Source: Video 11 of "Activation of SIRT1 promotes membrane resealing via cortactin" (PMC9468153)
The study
The authors injure the plasma membrane of cultured cells and isolated mouse muscle fibres with a laser, and test whether resveratrol (a SIRT1 activator), SIRT1 and the actin-binding protein cortactin affect resealing and the actin cytoskeleton.

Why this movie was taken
It belongs to a pair testing the actin response when polymerisation is inhibited. C2C12 mouse myoblasts expressing actin-GFP (green, reports actin) were treated with cytochalasin D, an actin polymerisation inhibitor (10 µM for 30 min in the figure legend; the methods say 1 µM). From the video order this is probably the vehicle (DMSO) cell and Video 12 the resveratrol cell, but the file has no label. Single confocal panel, 100× objective. A 1 µm × 1 µm area at the cell edge was irradiated at 405 nm, 15 times over about 20 s. The methods give images every 5 s before and after injury, and also during it. The white box is not explained. No clock or scale bar is visible in the frames supplied.

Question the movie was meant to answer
How do actin-GFP and the cell edge behave around a laser injury when actin polymerisation is inhibited?

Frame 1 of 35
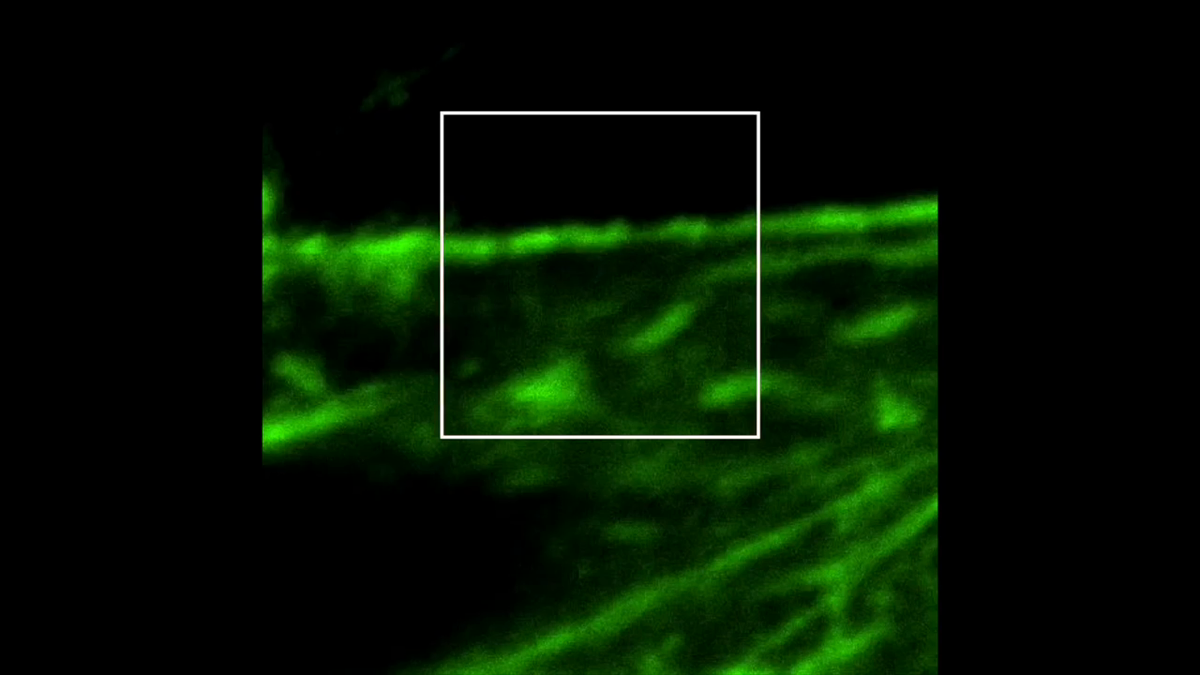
This myoblast holds its free edge with a continuous actin bundle running just beneath the plasma membrane, with longer stress-fibre-like bundles deeper in the cell. Actin-GFP labels both filaments and free monomers, so bright structures are dense filament arrays or aggregates and the faint haze between them is probably mostly monomer and fine meshwork. Normally filaments turn over by adding subunits mainly at their barbed ends. Cytochalasin D caps those ends, so existing filaments can persist or break while new growth is largely blocked.

The drug probably explains the cell's present state: the edge bundle is uneven and beaded, and the interior holds short, thick, isolated rods and clumps, as expected when cables fragment and actin collects into foci. Without an untreated frame of this cell, that remains an inference. Several long bundles survive, so the network is not fully dismantled.

The edge is unbroken, with no gap or local actin build-up that would mark a wound, so this is probably before injury. The laser will open the membrane at this edge. In other cells, calcium entering through such a wound triggers membrane fusion and cortical remodelling, with actin first cleared and then rebuilt around the site. The test is how much of that actin response remains when polymerisation is inhibited.

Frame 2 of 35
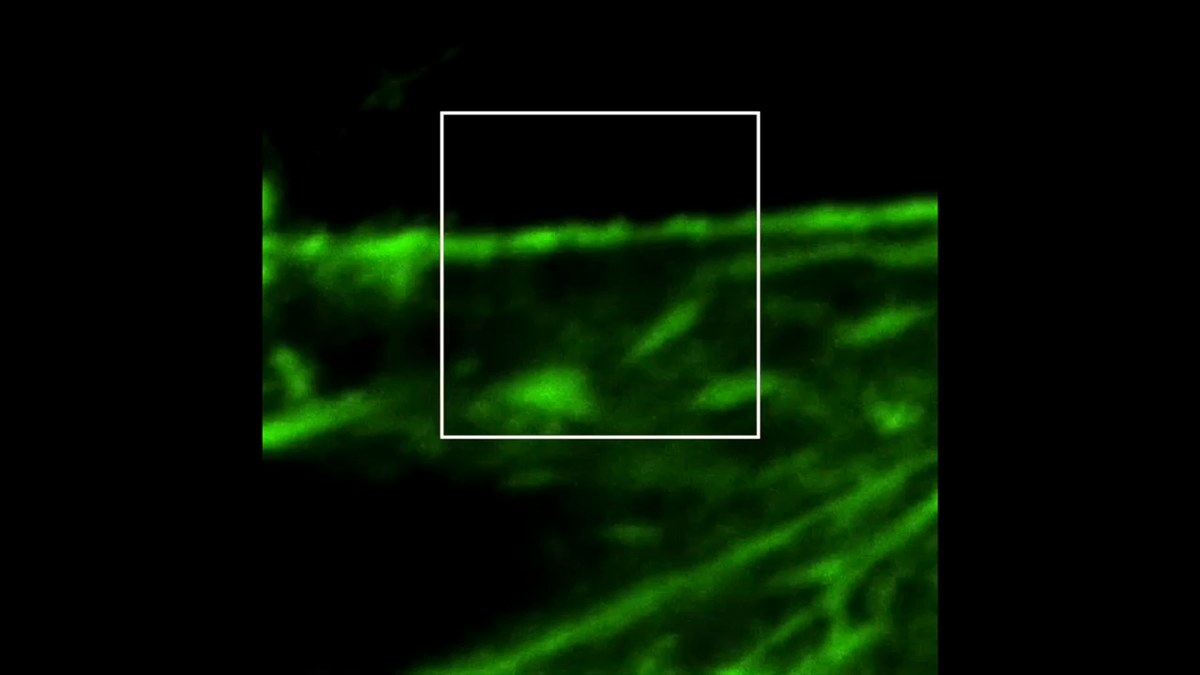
The cell's edge bundle holds steady while its short interior actin pieces shift and change shape, so the drug-treated network is still mechanically active before any visible wound. The beads along the edge keep nearly the same positions and the margin shows no gap. Deeper in, the rod near the left-hand stress fibre now stands at a steeper angle, the large clump has broadened slightly, and the slender rod beside it has moved a little, whereas the long bundles barely change.

Pieces moving in different directions argue against simple drift of the whole cell. Myosin II pulling on disconnected filaments is a likely cause, since cytochalasin-induced foci in other cells contain myosin and contract. Small focus changes could also alter these shapes, and one interval cannot separate the two. This gives a baseline: modest rearrangement of interior clumps should not by itself be read as a response to injury.

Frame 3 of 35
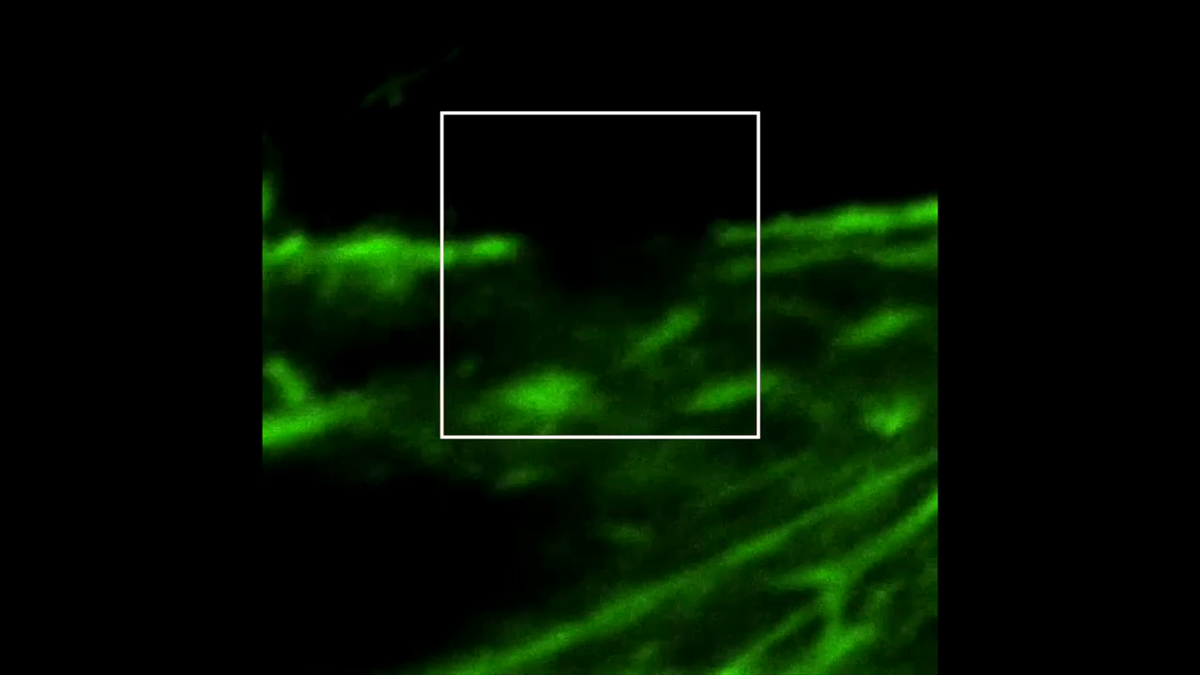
The laser has now injured the edge: the myoblast's cortical bundle is cut, leaving two separated stumps, and the faint actin just beneath has gone dark in a shallow notch. On both sides the surviving beads have shifted away from the gap, and the left stump ends in what is probably one of the earlier beads, pulled back. This recoil suggests the bundle was under tension, presumably from myosin II, despite cytochalasin D.

Bleaching of actin-GFP by the 405 nm light could account for some of the dark gap but not for the displaced beads. Direct laser damage probably cut the filaments, and calcium entering through the opened membrane may widen the loss by activating gelsolin or calpain. Actin-GFP does not show whether the membrane is still open.

The interior clumps and deep stress fibres change little, so the damage is local. No new actin has built up along the notch, though it is too early to credit the drug.

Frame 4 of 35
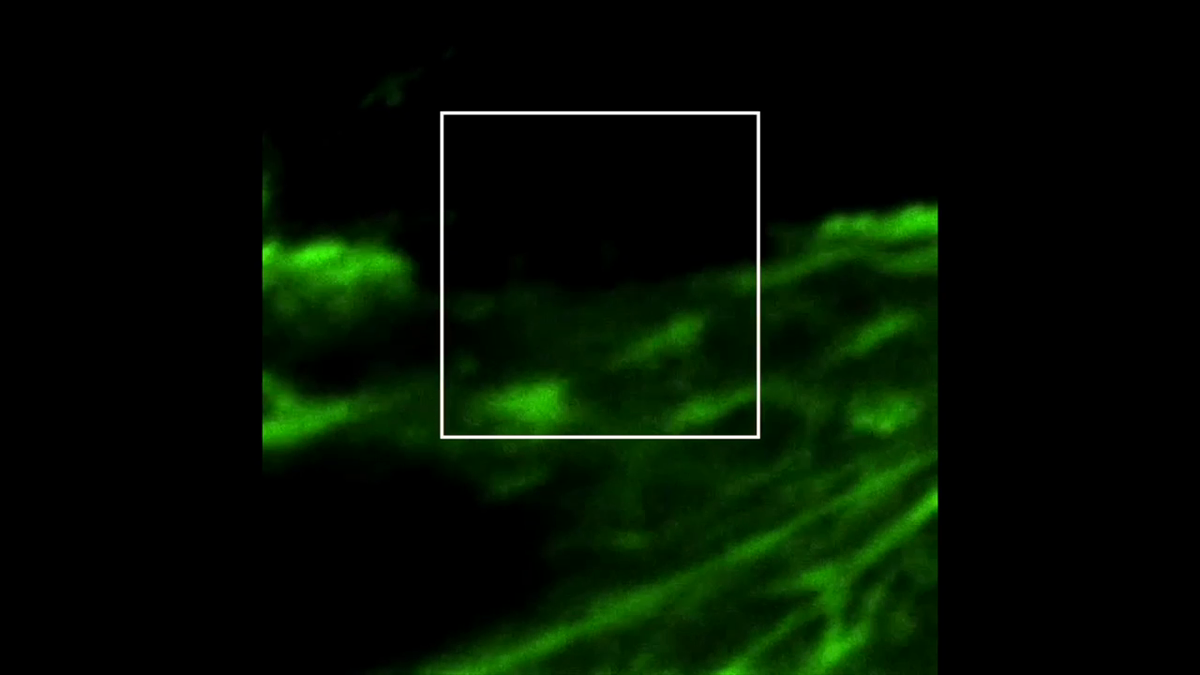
The severed edge bundle keeps shortening on both sides of the wound, roughly doubling the gap between its stumps. The left stump has lost its thin, beaded length and now ends in the thick, lumpy actin that already lay further back along the edge before injury and has been carried back with it; the outer strand on the right has retracted somewhat less. The thin length may have bunched into this mass by elastic recoil plus myosin II pulling, but the stump is no thicker or brighter than that region was before, so later laser pulses or disassembly could equally have removed it.

Without the cable's support, the faint cortical actin now ends in a broad, shallow hollow deeper in the cell, suggesting that the edge itself has retreated, although actin-GFP does not mark the membrane. The inner right strand stays extended along this new margin, so it was probably not cut, or is anchored separately.

The release also reaches the interior: the large clump and the lower rod lurch toward the left stump and deeper, the clump by about half a cable width and the rod by more than one, several times their pre-wound movement, and the small rod drops onto the left-hand stress fibre. The fragmented network is therefore still mechanically coupled to the edge, whereas the deep stress fibres hardly move. No bright actin band lines the hollow.

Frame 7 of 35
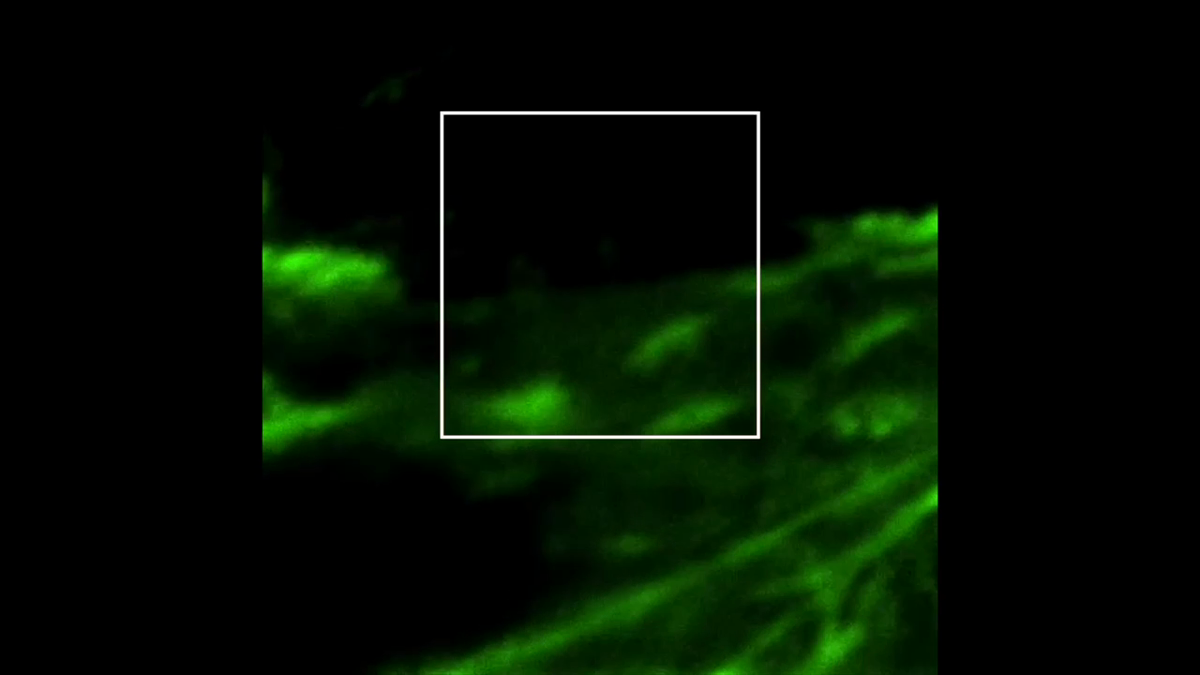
The cut edge bundle is still retracting, but much more slowly, as expected when a tensioned cable has released most of its stored elastic strain and now creeps against drag and its remaining anchors, perhaps with some myosin II pulling. The left stump draws back slightly and stays compact, while the bright end of the outer right strand also recedes, leaving a dim tail. The inner right strand still holds the new margin.

Across the middle of the wound, the cell keeps a smooth, faint actin boundary in place; it sinks a little further only next to the left stump, where the cytoplasm is poorest in actin. It gains no bright band. In other cells actin often accumulates at wounds within tens of seconds to minutes, so its absence fits blocked barbed-end growth, but it is still early and there is no untreated cell to compare.

Deeper in, the lower rod loses its faint strand toward the right, and an oval clump beyond it resolves into beads. Fine filaments nearby fade into haze, suggesting further fragmentation, although a slight focus change could contribute.

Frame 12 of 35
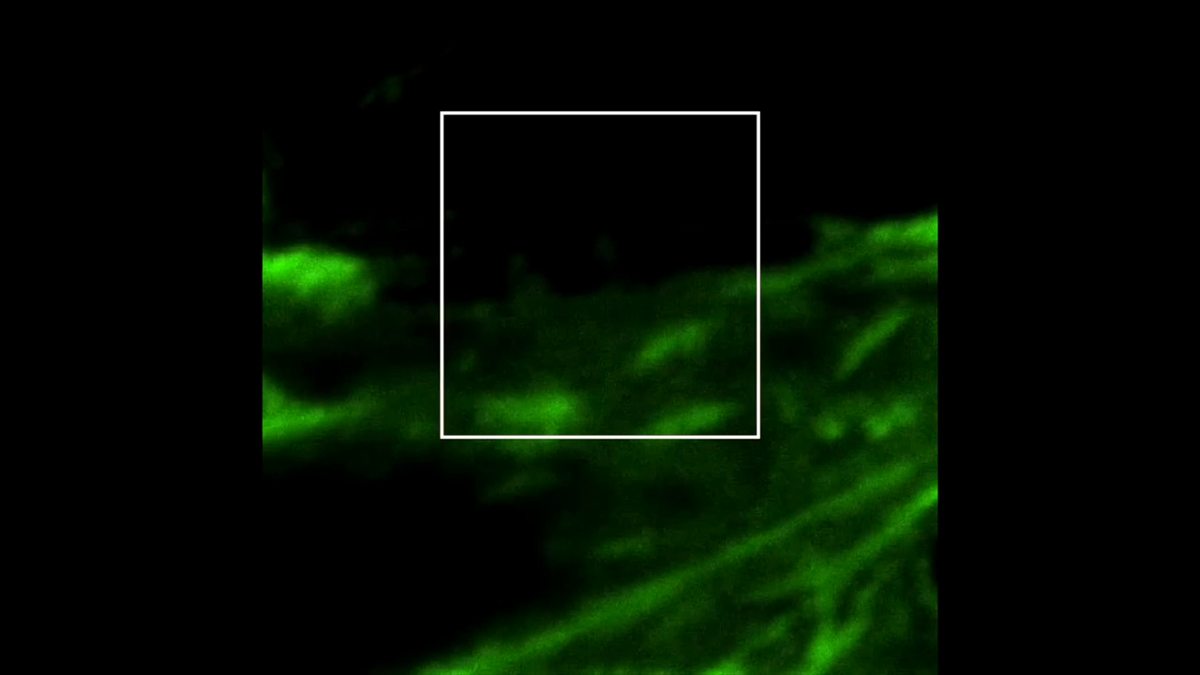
The wound has settled into a slow creep, with no actin rebuilding: the left stump of the cut edge bundle shortens a little further into a blunter, compact mass, and the bright part of the outer right strand recedes, again leaving a dim tail. Gradual shortening of already detached actin fits residual myosin II pulling against drag and anchors, since elastic recoil should be mostly spent.

Along the hollow, the cell keeps its faint margin in place, now slightly uneven, with weak nubs but no bright band. If frames are 5 s apart, about 45 s have passed since the cut appeared, so the missing accumulation increasingly fits blocked barbed-end assembly. It does not show whether the membrane has resealed.

Deeper in, the large clump flattens and spreads, the beaded clump separates into two groups, and the rod above it narrows. Existing actin is probably being redistributed or fragmented, as before wounding, though focus may contribute. The long stress fibres persist.

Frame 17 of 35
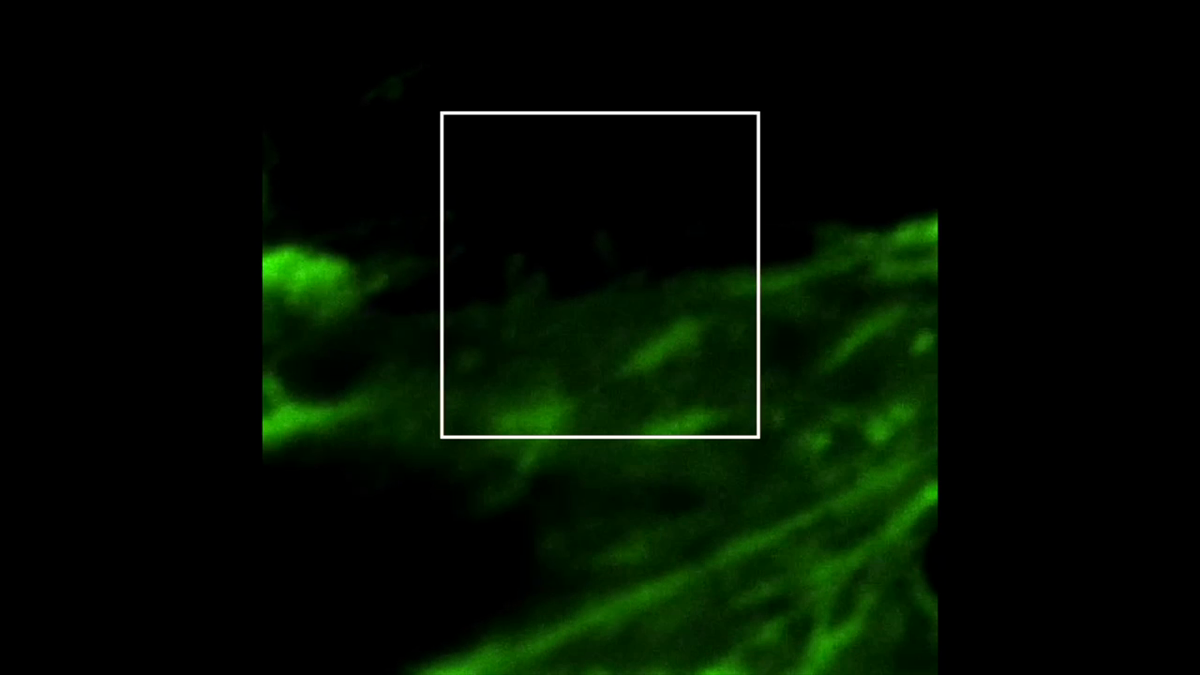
The cut edge bundle keeps shortening slowly, and after about 70 s (if frames are 5 s apart) the wound still has no actin band. The left stump draws back a little into a rounded mass, leaving a faint strand at its tip that is probably a thin remnant of the cable. The bright end of the outer right strand recedes again, while the inner strand holds the margin. Continued shortening this late supports slow myosin II contraction of old filaments. The faint spikes beyond the hollow stay fixed where they were, so they may be retraction fibres left as the edge withdrew; they are too weak to count as repair protrusions.

Deeper in, the rods and beads right of the wound creep leftward, opposite to the outer right strand, and a small focus enters the field among them. Contractile imbalance in a loosely connected network could carry them. The large clump dims and sinks toward the small rod just below it until the two join, so its apparent tail is partly that older rod. No visible redistribution of actin reaches the wound edge.

Far from the wound, beside the deep stress fibres, a rounded space with no actin signal opens while the fibres around it stay put; it could be a vacuole or a gap in the cell.

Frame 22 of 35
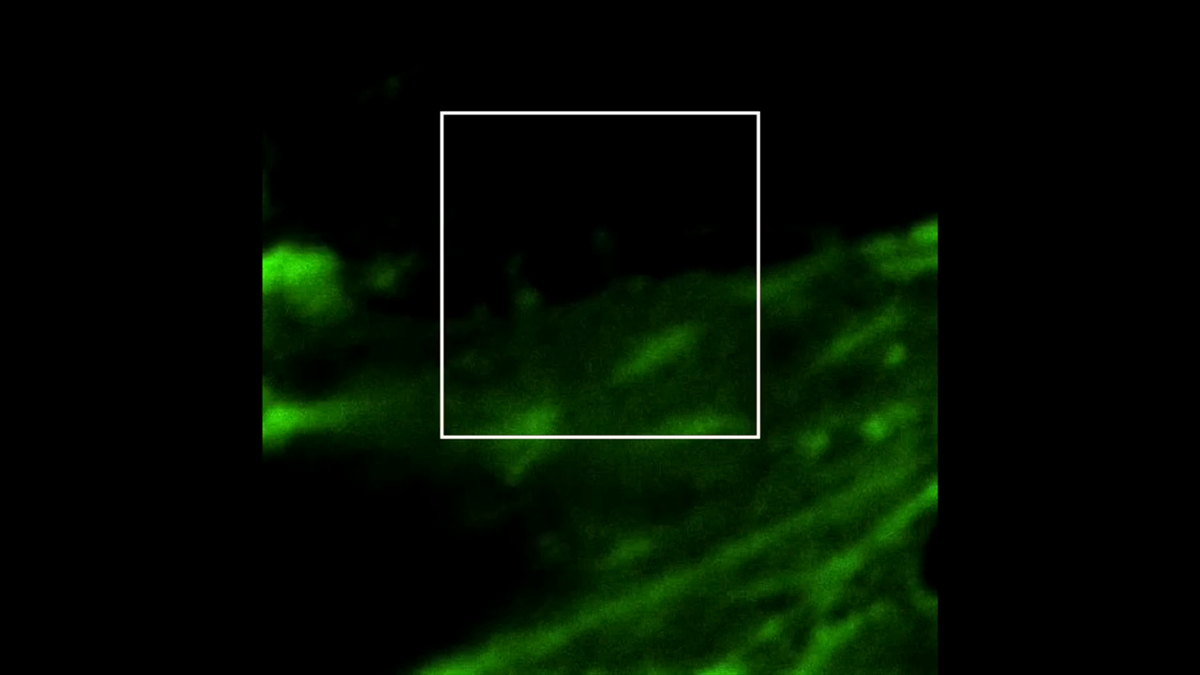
The old cable is still contracting and thinning out, while the wound remains without an actin band at about 95 s (if frames are 5 s apart). The left stump draws back further from the faint strand at its tip, which stays behind as a small focus outside the margin, joined to the stump only by a dim bridge. Because the focus stays put while the stump recedes, it is probably anchored, perhaps by a remaining adhesion, and the link is being stretched by myosin II pulling on weakly cross-linked filaments that cytochalasin D keeps from regrowing. Beside this stump the faint margin sinks deeper into the cell. The outer right strand recedes again.

The inner right strand, which had braced the margin, dims and becomes diffuse near the wound, yet the cell edge there barely moves. That support may be loosening, though a focus change could contribute. One weak nub on the hollow condenses into a small spot, too isolated to count as a repair band.

Deeper in, the large clump loses area and brightness and narrows to a pointed tip, while the small rod it had joined fades. Pure contraction would concentrate its actin, so loss of filaments is more likely. A nearby small focus keeps creeping leftward, but no actin stream reaches the wound.

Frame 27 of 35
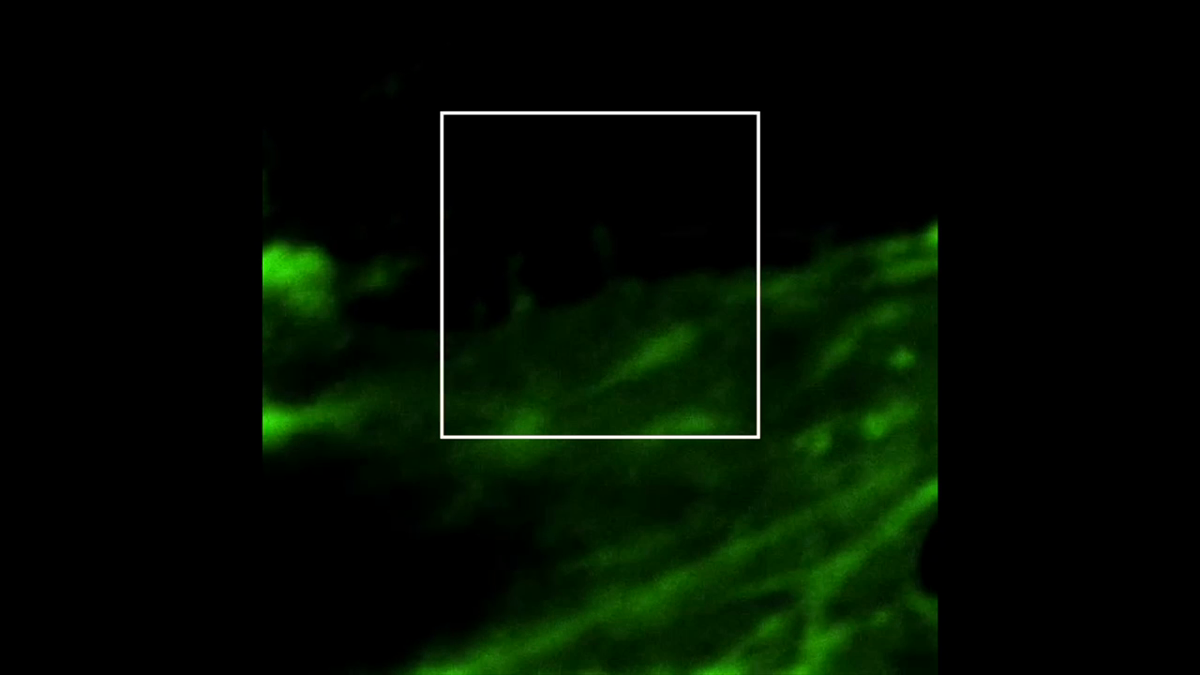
The wound still has no actin band about 120 s after the cut (if frames are 5 s apart), and the cell is slowly pulling apart its old actin without visibly replacing it. The left stump shortens slightly again, and the small focus beyond it now moves a little the same way while drawing out a faint tail. That shared motion suggests the dim bridge, or common membrane, carries some of the pull. Nearby, the faint margin retreats deeper into the cell, by most of a cable width.

On the right, the outer strand dims at its end, but the inner strand stays visible and the edge along it holds, weakening the idea that this support is failing. The middle of the hollow, which has no visible cable, holds equally well.

Deeper in, the pointed tip of the large clump separates, slides away from the wound and fades as the clump dims, which favours fragmentation, though focus may contribute. The small focus that had been creeping leftward now shifts slightly back, so that creep was not sustained flow toward the wound.

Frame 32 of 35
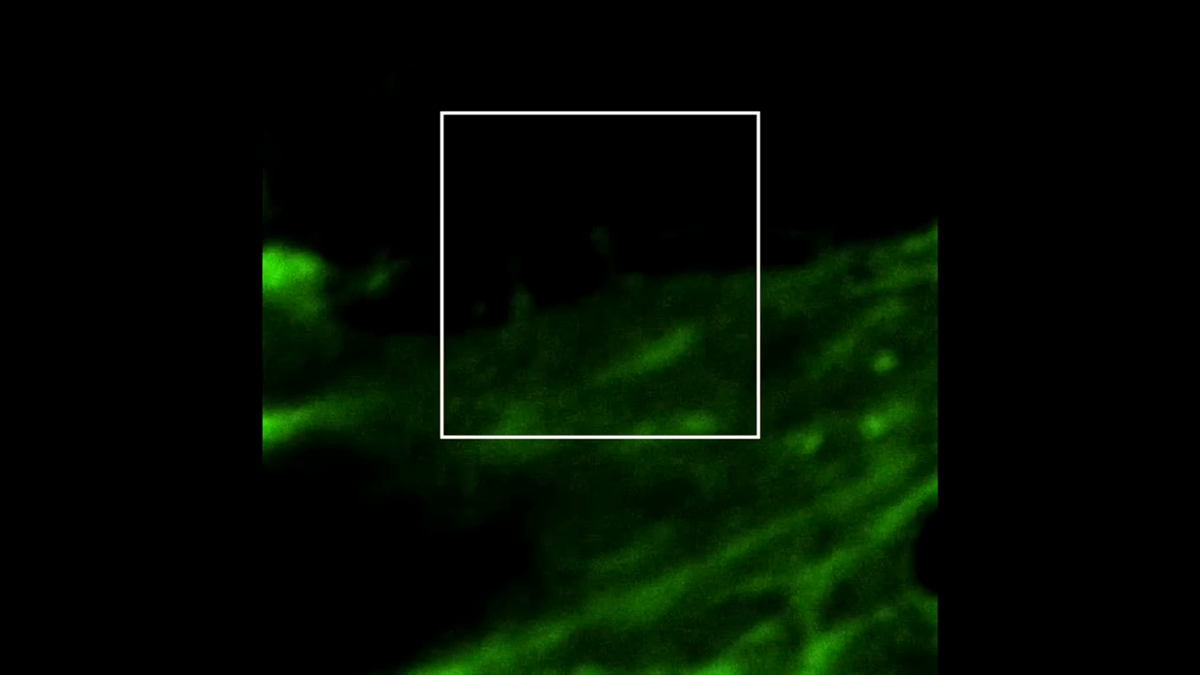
The cell still builds no actin band at the wound about 145 s after the cut (if frames are 5 s apart), while its old filaments keep contracting and thinning out. The left stump shortens slightly, but the small focus beyond it stays nearly in place and the bridge between them dims, so any tether is slack or weak and their earlier shared motion did not last. The weak spot on the hollow becomes diffuse again, arguing against it being a stable site of repair assembly. The margin otherwise barely moves, although the inner right strand dims beside it.

Deeper in, the small focus on the right resumes its leftward creep and then stalls; intermittent myosin II pulling would explain it, but it still delivers no actin to the wound. The large clump fades further, probably by fragmentation, with bleaching or focus contributing. The long stress fibres persist, as expected if stable cables outlast blocked barbed-end growth.

